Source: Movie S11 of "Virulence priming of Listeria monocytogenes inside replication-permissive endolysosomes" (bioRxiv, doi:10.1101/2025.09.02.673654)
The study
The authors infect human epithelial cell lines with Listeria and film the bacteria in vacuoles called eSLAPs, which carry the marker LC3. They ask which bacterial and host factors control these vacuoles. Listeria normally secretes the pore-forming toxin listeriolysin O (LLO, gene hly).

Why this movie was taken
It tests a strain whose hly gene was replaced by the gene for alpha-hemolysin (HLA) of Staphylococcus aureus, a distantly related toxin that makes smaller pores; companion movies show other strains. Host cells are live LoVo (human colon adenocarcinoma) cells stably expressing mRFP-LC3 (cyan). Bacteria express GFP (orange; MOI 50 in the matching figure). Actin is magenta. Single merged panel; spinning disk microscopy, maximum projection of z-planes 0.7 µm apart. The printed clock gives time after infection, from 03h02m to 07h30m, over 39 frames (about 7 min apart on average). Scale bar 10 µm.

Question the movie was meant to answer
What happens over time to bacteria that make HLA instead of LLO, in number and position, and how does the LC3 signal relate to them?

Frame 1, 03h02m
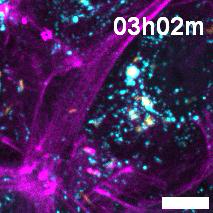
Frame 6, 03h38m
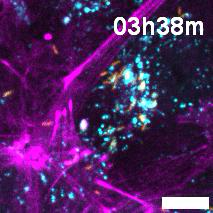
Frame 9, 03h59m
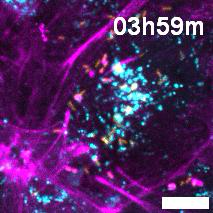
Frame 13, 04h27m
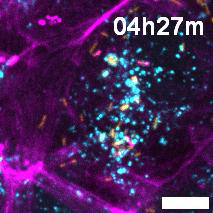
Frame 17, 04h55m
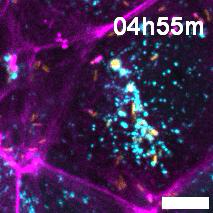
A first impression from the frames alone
The long-lived vacuole may descend from the one that opened, by partial emptying and resealing. Frames: at 03h24m no separate large GFP- and LC3-positive body is evident right beside the compartment about to open. At 03h31m the GFP clump spills to one side while LC3 with some GFP stays behind. A bright LC3 body with a GFP-containing core is then at nearly the same place at 03h38m, 03h52m, 03h59m and 04h06m, and becomes the round compartment that grows to the end. Inference: rupture may have been incomplete, some bacteria stayed in the remnant, and the membrane closed again. Alternatively a neighbouring vacuole, or a single rod seen beside it at 03h24m, was newly enclosed. Membrane repair on damaged vacuoles is known, but a bacterial vacuole that releases part of its load and regrows would be a distinct route to a lasting niche.

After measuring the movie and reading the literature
Did a burst Listeria vacuole refill, or neighbour?
In one film, one Listeria-filled vacuole opened and let out most of its visible bacteria, and a small bacteria-containing body at about the same place then grew into a large vacuole, but the film is too slow to tell whether it was the old vacuole or a neighbour touching it.

Listeria that leave an eSLAP are expected to leave it for good. In this one movie of the HLA strain, a vacuole opens early, and the vacuole that grows to the end of the film starts within about 1-2 um of that site. Are they the same vacuole? The tests that would decide (faster single planes, a membrane-integrity or cytosol-exposure marker, a second HLA movie) are not available, so parentage stays open.

The release is real (1 of 1 event). Until 03h24m a round, GFP-filled, LC3-coated body sits at the edge of the cluster. At 03h31m its GFP splits into an LC3-poor clump and an LC3-overlapping part, still joined. GFP in LC3-poor pixels rises from about 0.5k to 11k, against 2.8k for a free rod. From 03h38m a compact LC3+ body with about two rods' worth of GFP can be followed in every frame; its area grows about fivefold from 04h06m to 07h30m. The budget is rough: total GFP in the region was not conserved.

The first reader saw no separate large body beside the vacuole at 03h24m. That is only partly right: an LC3-bright lobe abuts it and a GFP rod touches the lobe. At 03h31m there is a second LC3+/GFP+ patch where that rod would be if it moved with its neighbours. A displacement test favours the remnant under two motion corrections and the neighbour under two; averaged, it gives no preference and is marginally for the remnant. No LC3 rim is resolved at 03h31m-03h45m.

What tips my judgement is the companion movies: 0 of about 9 ruptures in S7, S8, S9, S10 and S14 refilled. In S8 a burst vacuole's Gal8-bright remnant lasted for hours without refilling. In S14 a cytosol-exposure label covered the bacteria of both vacuoles within about one frame each. Eight of the nine are WT and one PFO, so they do not exclude different behaviour with HLA.

Fig 3G shows this vacuole only from 03h52m, after the rupture, and the text does not discuss its origin. Earlier work by the group argues that growing WT eSLAPs are not recaptured bacteria. Repair of leaky vacuoles is described for Coxiella and mycobacteria. Five searches returned no vacuole that released bacteria, closed and regrew.

I put a touching neighbour at 40%, a retained remnant at 30%, recapture at 15% and hidden overlap at 15%. Resealing and any role of HLA are untested.

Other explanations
(A) Partial emptying, with bacteria kept in the remnant, resealed or never fully open (about 30%). For: GFP bridge from clump to LC3-covered part in frame 5; shortest raw link to frame 6 (2.2 px); favoured by two of four motion corrections (0.161 v 0.002; 0.509 v 0.015). Against: less likely under the other two (0.155 v 0.24; 0.04 v 0.49); LC3 radial profiles show no clear rim around the GFP in frames 5-7; 0 of about 9 ruptures elsewhere did this; in S14 a cytosol-exposure label covered the bacteria of each vacuole within about one frame (2 of 2 vacuoles). Resealing itself is untested.

(B) A released bacterium recaptured in LC3 membrane (about 15%). For: close LC3; after the S10 release an LC3+ bacterium of unknown origin appears nearby. Against: that one did not grow, and the group's 2020 paper found bacteria growing in WT eSLAPs unlabelled by YFP-CBD before rupture; not tested for HLA.

(C) A body hidden above or below by projection, or merging of both patches (about 15%). Cannot be tested in a projection.

(D) Noise, drift or duplicated frames: rejected; frames are unique and peaks (155-169) are well above background (about 4).

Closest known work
Nearest opened, same system: PMC7580998 (passages). Same group and LoVo cells; eSLAPs grow, then rupture and bacteria disperse; YFP-CBD stays off until rupture, arguing against recapture. No partial emptying then regrowth in the passages read.
Nearest opened, same idea: PMC13712727 (passages). Mycobacterium marinum vacuoles go through damage/repair cycles before full rupture, keeping a permissive niche. Differs: organism, and no release of part of the load followed by regrowth in the passages read.
PMC5401879 (passages): Coxiella vacuoles are transiently damaged and proposed to reseal with help from autophagy; it cites similar repair of Salmonella vacuoles. Differs: leak of protons and dye, not of bacteria.
Seen as abstract openings only: PMC10558455, PMC10653851, PMC7416114, PMC9765609, PMC11921966.
Left as new, if it were true: a vacuole that lets whole bacteria out and then regrows from those it kept. That is not demonstrated here.

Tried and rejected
Backward tracking of the final vacuole: continuous to frame 6, but in frame 5 it jumps to the released clump, so tracking alone does not give parentage. LC3 registration from frame 4 to 5 gave two equal solutions, (0,-7) and (5,-2), both r=0.47. The displacement test splits two to two between remnant and neighbour. LC3 radial profiles do not resolve a rim in frames 5-7. The GFP budget is rough, because total GFP was not conserved and the vacuole saturates. The S9 lower vacuole looked like slow emptying, but its GFP dispersed by about frame 17 with no regrowth. The rupture count in companion movies is by eye on sampled frames, not by automated tracking.

